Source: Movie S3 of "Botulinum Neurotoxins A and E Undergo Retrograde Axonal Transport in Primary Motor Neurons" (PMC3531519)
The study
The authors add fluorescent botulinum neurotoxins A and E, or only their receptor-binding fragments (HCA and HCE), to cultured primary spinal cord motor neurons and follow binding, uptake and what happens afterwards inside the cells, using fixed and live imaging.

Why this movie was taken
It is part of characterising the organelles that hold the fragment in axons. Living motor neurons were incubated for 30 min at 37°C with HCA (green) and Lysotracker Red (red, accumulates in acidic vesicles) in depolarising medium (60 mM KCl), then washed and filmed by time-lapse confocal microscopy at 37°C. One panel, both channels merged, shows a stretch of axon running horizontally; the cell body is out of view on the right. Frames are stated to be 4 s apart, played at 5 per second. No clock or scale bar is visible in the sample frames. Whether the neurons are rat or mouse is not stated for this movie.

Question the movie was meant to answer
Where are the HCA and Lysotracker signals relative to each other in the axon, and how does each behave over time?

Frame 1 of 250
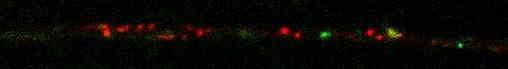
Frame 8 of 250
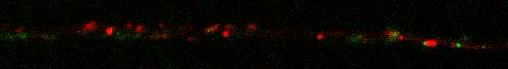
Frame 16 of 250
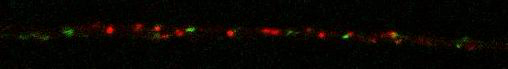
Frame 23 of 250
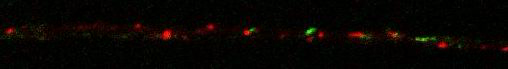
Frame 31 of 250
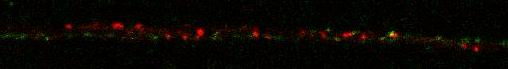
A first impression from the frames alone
Bright HCA travels consistently toward the soma in carriers with little Lysotracker. Seen: bright HCA carriers repeatedly enter distally and exit on the soma side, mostly separate from strong Lysotracker signal, with no sustained distal run of a bright HCA carrier noted. Known from other work: retrograde signalling and tetanus toxin carriers in motor neurons can remain near neutral. Inference: this botulinum fragment, classically considered to act at terminals, may enter a similar long-range carrier and avoid early acidification. Because only the binding fragment is followed, active toxin reaching the soma or another neuron is not shown. Lysotracker cannot exclude weak acidity.

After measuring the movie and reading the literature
Botulinum fragment rides low-acid carriers toward cell body
In this nerve fibre, bright carriers of the botulinum binding fragment that could be followed ran almost only toward the cell body and none carried a strong acid-compartment signal throughout, which the source paper already states and counts.

Two measurements speak against the strong form of the claim, so they come first. Raw red at bright HCA spots is well above its surroundings. And after correction for video colour loss, the 12 carriers followed before about frame 75 still show some red excess: 21% of their points against 11% at the same places in other frames, with 5 of 24 tracks having a median red ratio above 0.5. 'Little Lysotracker' is therefore kept only as: most mobile carriers are not strongly and lastingly positive.

What supports that form? Blue, which carries no label, rises with red at green spots, and simulated pure green spots come out of 4:2:0 compression with equal false red and blue. Of 24 somaward carriers none is red in every frame and 2 are red in at least half, one of them beside a large red organelle. In the later 12 carriers 0 of 55 points are red, though Lysotracker dims as well. The same measure recovers synthetic double-coloured spots and a parked double-positive spot.

Direction is clear. 24 of 25 linked bright chains run toward the cell body, where shuffled frames give about two each way. The one exception hops backwards through a convoy of somaward carriers. HCA added only to the axonal side runs the same way, as do p75NTR carriers in the HCA film and, with more exceptions, HCE. Stationary HCA is also present, and slow movement was not counted.

The best explanation is fast retrograde transport in carriers that are not strongly acidic. Movement and weak dye signal are seen in one axon; carrier identity, pH, motor and the earlier endosomes are untested in this film, so avoidance of early acidification remains open. The parking of some carriers at acidic organelles was tested and is weak: 39% of 18 slow steps against 29% by chance.

The paper already says all of the supported part. The legend of this movie states it, Fig 6 counts 5.2% positive carriers, and Figs 4, 5, 7, 10 and S3 give the shared tetanus and p75NTR route, the full-length toxins and the model. An adenovirus paper shows the same class of non-acidic carrier; a later botulinum paper points to autophagosomes for part of the traffic. The finding is real, ordinary for this paper, and scores low.

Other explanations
1) A sizeable early minority of HCA carriers is Lysotracker-positive. For: early excess, 5 of 24 tracks. Against: red is not held along the runs (0 of 24 in every frame), all 5 lie where red organelles are dense. Probability 0.2.
2) Most HCA carriers are red. Against: blue control, simulation, late tracks 0 of 55 points. Probability 0.03.
3) Channel timing displaces red from fast green carriers. Against: no offset side peak in red within 60 px of green, but the profile mixes speeds; not fully excluded. Probability 0.05.
4) Late lack of red is Lysotracker fading. Partly possible: red maxima drop 201 to 134, but red organelles stay visible. Probability 0.1 as a main cause.
5) Direction is a linking artefact. Against: shuffled null, other movies. Probability 0.02.
6) Retrograde autophagosomes contribute. A later paper says so for BoNT/A-Hc; no marker here. Probability 0.2.

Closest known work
Nearest: PMC3531519 (source, opened), same movie and conclusion, counted over more movies; nothing is left as new in the claim. PMC2677547 (opened): CAV-2 adenovirus in motor neuron axons in non-acidic Rab7-positive carriers shared with tetanus HC, axonal pH mostly 6-7; other cargo, bidirectional with retrograde bias. PMC4726273 (opened): BoNT/A-Hc in a non-recycling vesicle pool, cites retrograde autophagosomes; hippocampal neurons, other markers. PMC4787026 could not be opened.

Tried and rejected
Raw red as evidence of colocalisation: rejected by blue control and compression simulation. That compression is 4:2:0 in the original file is inferred. Pooled comparison over all 108 track points (10% v 6-11%) hid the early excess and was replaced by the early/late split. Wide-window chroma ratio: noisy. Red direction: long chains at threshold 70 lean somaward (17 v 2), but totals 52 v 30 sit close to the null 39 and 37, so no claim; apparent distal red runs at frames 18-23 and 30-35 could not be followed by eye. Green fading of the parked spot while red persists: general green dimming is enough.

